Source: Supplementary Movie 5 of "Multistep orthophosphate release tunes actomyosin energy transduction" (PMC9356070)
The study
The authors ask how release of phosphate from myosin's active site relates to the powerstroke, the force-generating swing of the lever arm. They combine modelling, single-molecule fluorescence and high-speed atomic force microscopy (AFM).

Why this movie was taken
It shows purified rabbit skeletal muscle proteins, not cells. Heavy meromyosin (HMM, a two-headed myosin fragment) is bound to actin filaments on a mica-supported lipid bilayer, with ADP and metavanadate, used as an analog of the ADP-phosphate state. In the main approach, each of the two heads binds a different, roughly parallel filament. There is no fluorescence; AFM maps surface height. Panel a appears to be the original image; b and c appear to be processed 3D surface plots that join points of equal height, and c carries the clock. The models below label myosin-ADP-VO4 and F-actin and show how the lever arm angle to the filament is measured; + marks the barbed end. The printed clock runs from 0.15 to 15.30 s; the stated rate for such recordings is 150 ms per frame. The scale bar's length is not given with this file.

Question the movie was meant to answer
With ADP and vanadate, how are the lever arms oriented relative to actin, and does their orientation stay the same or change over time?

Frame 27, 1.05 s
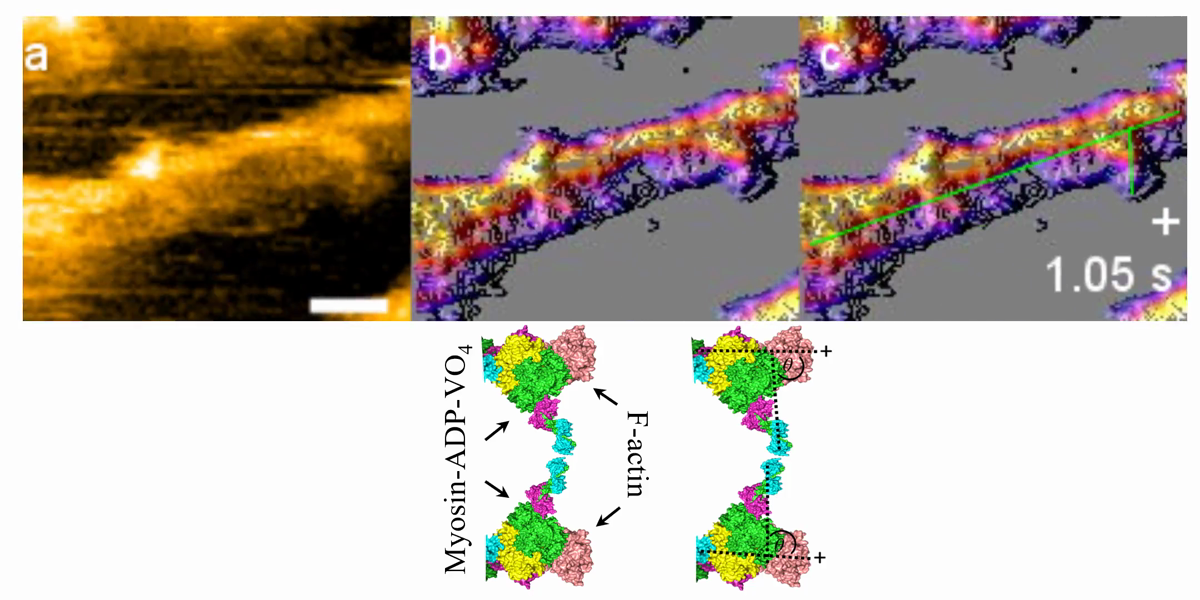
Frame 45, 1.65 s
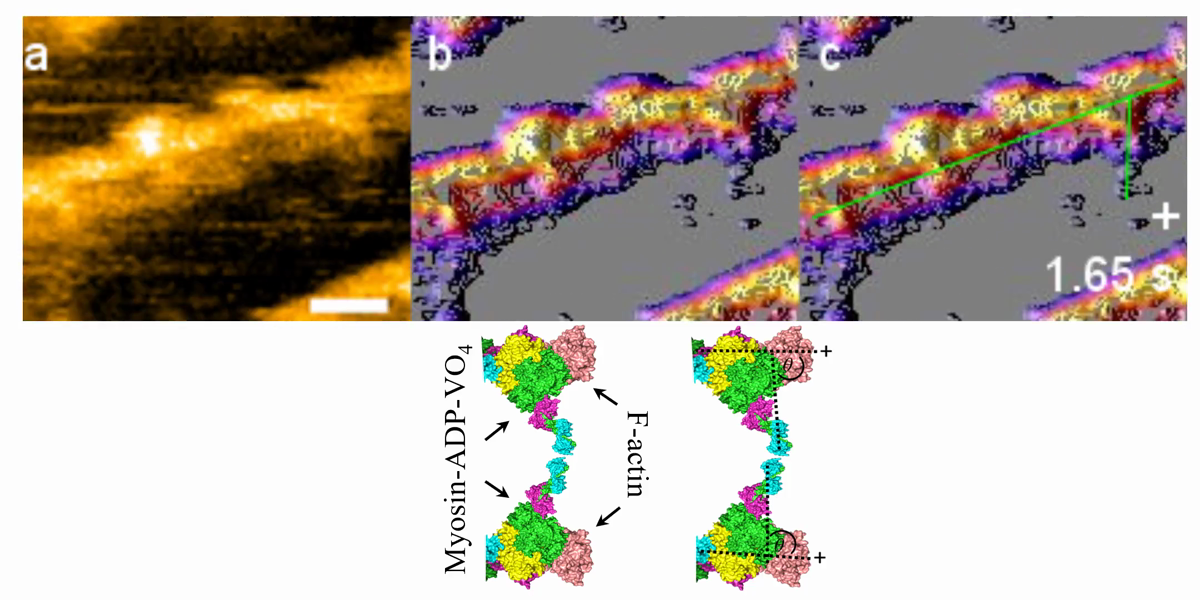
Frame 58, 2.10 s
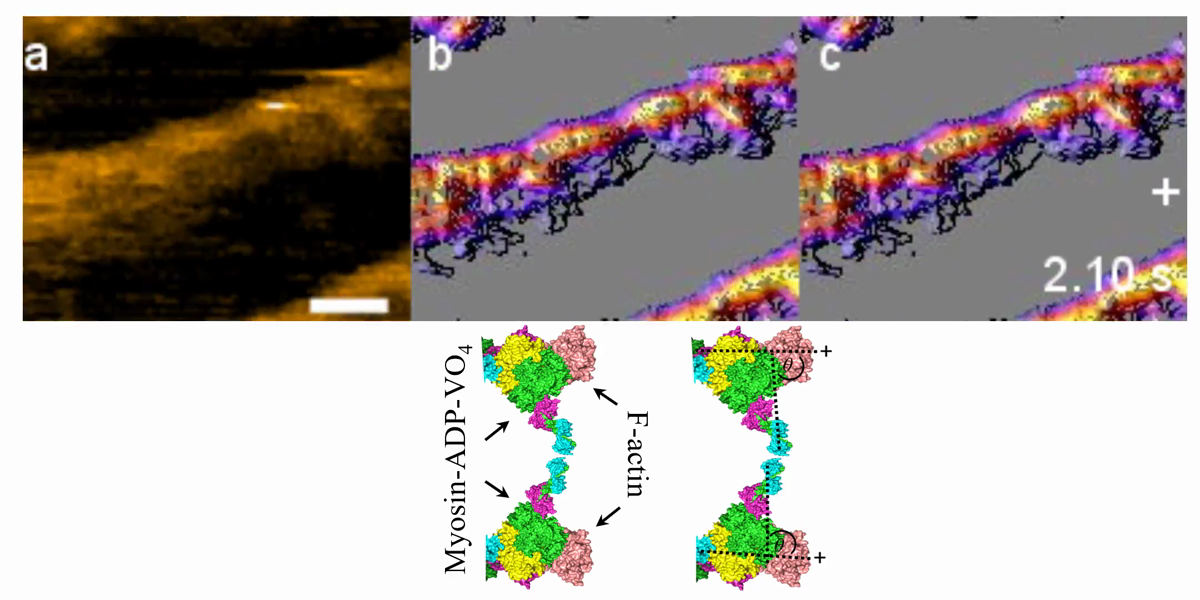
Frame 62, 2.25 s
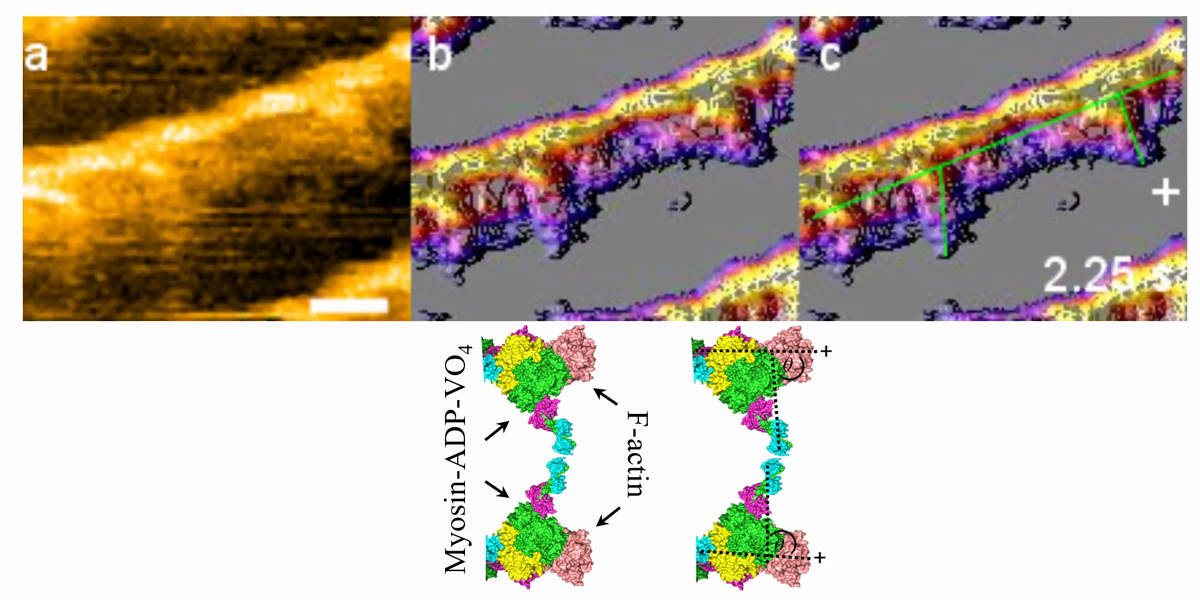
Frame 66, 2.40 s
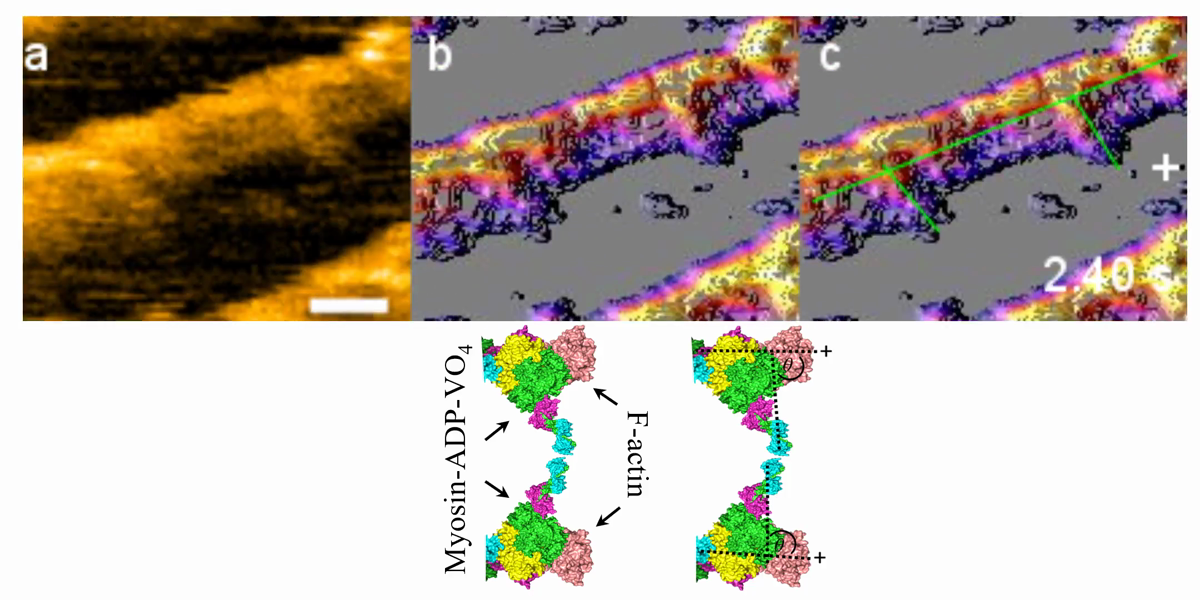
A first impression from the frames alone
Lever angles may differ by filament: upright on one, barbed-leaning on the other, nearly supplementary. Seen in frames: the notes list about 20 readings on the first filament, centred near 93°. Those on the neighbouring filament centre in the mid-70s. Both filaments carry the same polarity mark, slope obliquely, and have their measured levers on opposite flanks. Geometry: a straight bridge between two parallel filaments of the same polarity forces the two angles to sum to 180°. The bridged pair at 4.50 s reads 88° and 74°, a sum of 162°. A lever biased toward the vertical of the image would read above 90° on one flank and below 90° on the other. Several axes are nearly image-vertical, for example at 1.65 s (113°) and 13.05 s (69°). Inference: part of the broad 47-119° spread may come from which filament a head sits on or from scan geometry, rather than from nucleotide state. The pooled median would then mix two offset groups. Time is confounded with filament, because the first filament was mostly measured early, so gradual vanadate loss is another explanation. The group centres use only readings quoted in the notes.

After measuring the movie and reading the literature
Drawn myosin lever angle depends on which filament
In three of three testable recordings with phosphate-mimicking drugs, the hand-drawn myosin lever arms stand about 16-23 degrees more upright on the upper actin filament than on the lower one, a split the paper pools over, but the cause is untested and the raw pixels back it clearly in only one recording.

First, what is missing: nobody has redrawn these levers blind, rotated the scan, or split the source-data angles by filament, so the cause is untested. An independent pixel fit supports the split clearly in only 1 of 3 analog movies (Movie 4); in Movie 5 it is not significant (p=0.35 and 0.06) and in Movie 7 it fails (p=0.23).

The movie follows two-headed muscle myosin bridging roughly parallel actin filaments in a state meant to mimic myosin before its powerstroke. Levers are drawn by hand and the angles pooled. The first reader suspected that angle depends on filament. As drawn, it does: 93 deg on the upper filament (n=22) and 76 deg on the lower (n=90). It is not a drift in time: the split is there while both were annotated (86 v 70), and lower-filament angles rise later, whereas vanadate loss should lower them.

The upper filament is more upright in 3 of 3 testable analog movies (5, 4 and 7) and in 0 of 2 ADP movies by a clear margin. The analog-minus-ADP contrast is 18-24 deg with block-bootstrap intervals above zero, but these are five movies and a few molecules, Movie 4 has only four blocks, and chance agreement of two more movies with the first is one in four. The paper's example panels for vanadate and blebbistatin show the same order, though they may overlap with the movies.

The reader's mechanisms do less well. Image-vertical bias fails, since Movie 4 slopes the other way and keeps the sign. Exact supplementarity fails: bridged pairs sum to 151-166 where a straight bridge needs 170-175, and Movies 4 and 7 average about 150. A weaker coupling is seen in one ADP movie, where facing levers trade off frame by frame (rho -0.53, n=38), but not in the small samples from Movies 2, 4 and 7, and simple bridge geometry predicts the wrong sign for most pairs in Movies 4 and 7. I had considered a handed effect of actin's flank; the example panels, with + at the left, put the upright lever on the other flank, so I lowered it.

My reading is that attachment geometry contributes to the broad distribution, with drawing bias nearly as likely. A referee raised binding-site position; the authors did not split by filament. Filament explains about 16% of variance in this movie, so most spread, and the claim that levers fluctuate, is untouched. The earlier two-filament study was not available to me.

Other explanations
1. Hand-drawing or contour bias (about 35%). For: axes are drawn by eye; the raw-pixel fit is not significant in S5 (p=0.35, 0.06) or S7 (p=0.23), and an upper/lower rule holding across slopes is what an annotator habit would give. Against: S4 is significant on panel a (81 v 62.5, p=0.011) and panel b (89 v 76, p=0.034), although its panel alignment was mediocre and control positions on one flank were skewed (49 deg); bias would need to be absent with ADP.
2. Upper/lower scan-order or tip effect (about 12%): not excluded; the scan direction was never rotated over the same molecules. ADP S2 (upper 57, lower 56) speaks weakly against.
3. Bias to the vertical of the image (about 4%): in S5 both groups do lie near one image direction (lean +17 and -12), but S4 slopes the other way and keeps the sign where a vertical bias predicts reversal. Drift shear is about 1-2 deg.
4. Handed flank effect (about 6%): right flank, looking to +, is more upright in 3 of 3 analog movies. Against: Supp. Figs 13d and 14d have + at the left, so there the upright lever is on the LEFT flank (2 of 2), unless those panels are mirrored, which I could not check; 180-degree rotation about actin leaves the projected angle unchanged; myosin-5 swing has only 4 deg azimuth.
5. Gradual vanadate loss (about 3%): wrong time trend, present within simultaneous frames.

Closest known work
Nearest opened: PMC9356070 (source paper, passages and figures): same data and the referee's question; left as new is only the split of drawn angles by filament and the frame-by-frame trade-off in S3. PMC12158783 (opened, passages): time-resolved cryo-EM of primed and post-powerstroke actomyosin-5; lever angles of averaged heads, 4 deg azimuth; no two-filament tether. PMC5983842 (opened, passages): reviews HS-AFM of two-headed myosin V and variable vanadate-type orientations in replicas; no flank or filament comparison. Abstract only: PMC13510625 (communication between the two heads of rigor cardiac HMM), PMC2936580 (cross-bridge heterogeneity in insect flight muscle). Ref. 50 of the paper, the earlier HS-AFM study using the same two-filament approach, was not found by search and not read, so absence from print is not secure.

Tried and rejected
Image-vertical bias (S4 slope). Vanadate loss. Drift shear. Strict supplementarity. Handed flank effect, my earlier novel case, lowered after Supp. Figs 13d and 14d showed the opposite flank. First S2 split lost axes to a length threshold, redone. First registration and first bootstrap scripts failed and were replaced. Pixel ridge fit failed on S3 (no correlation with drawn axes) and in S7 (rho 0.18, p=0.33); synthetic recovery poor (60 read as 80 in S5), so its negatives and positives carry little weight.

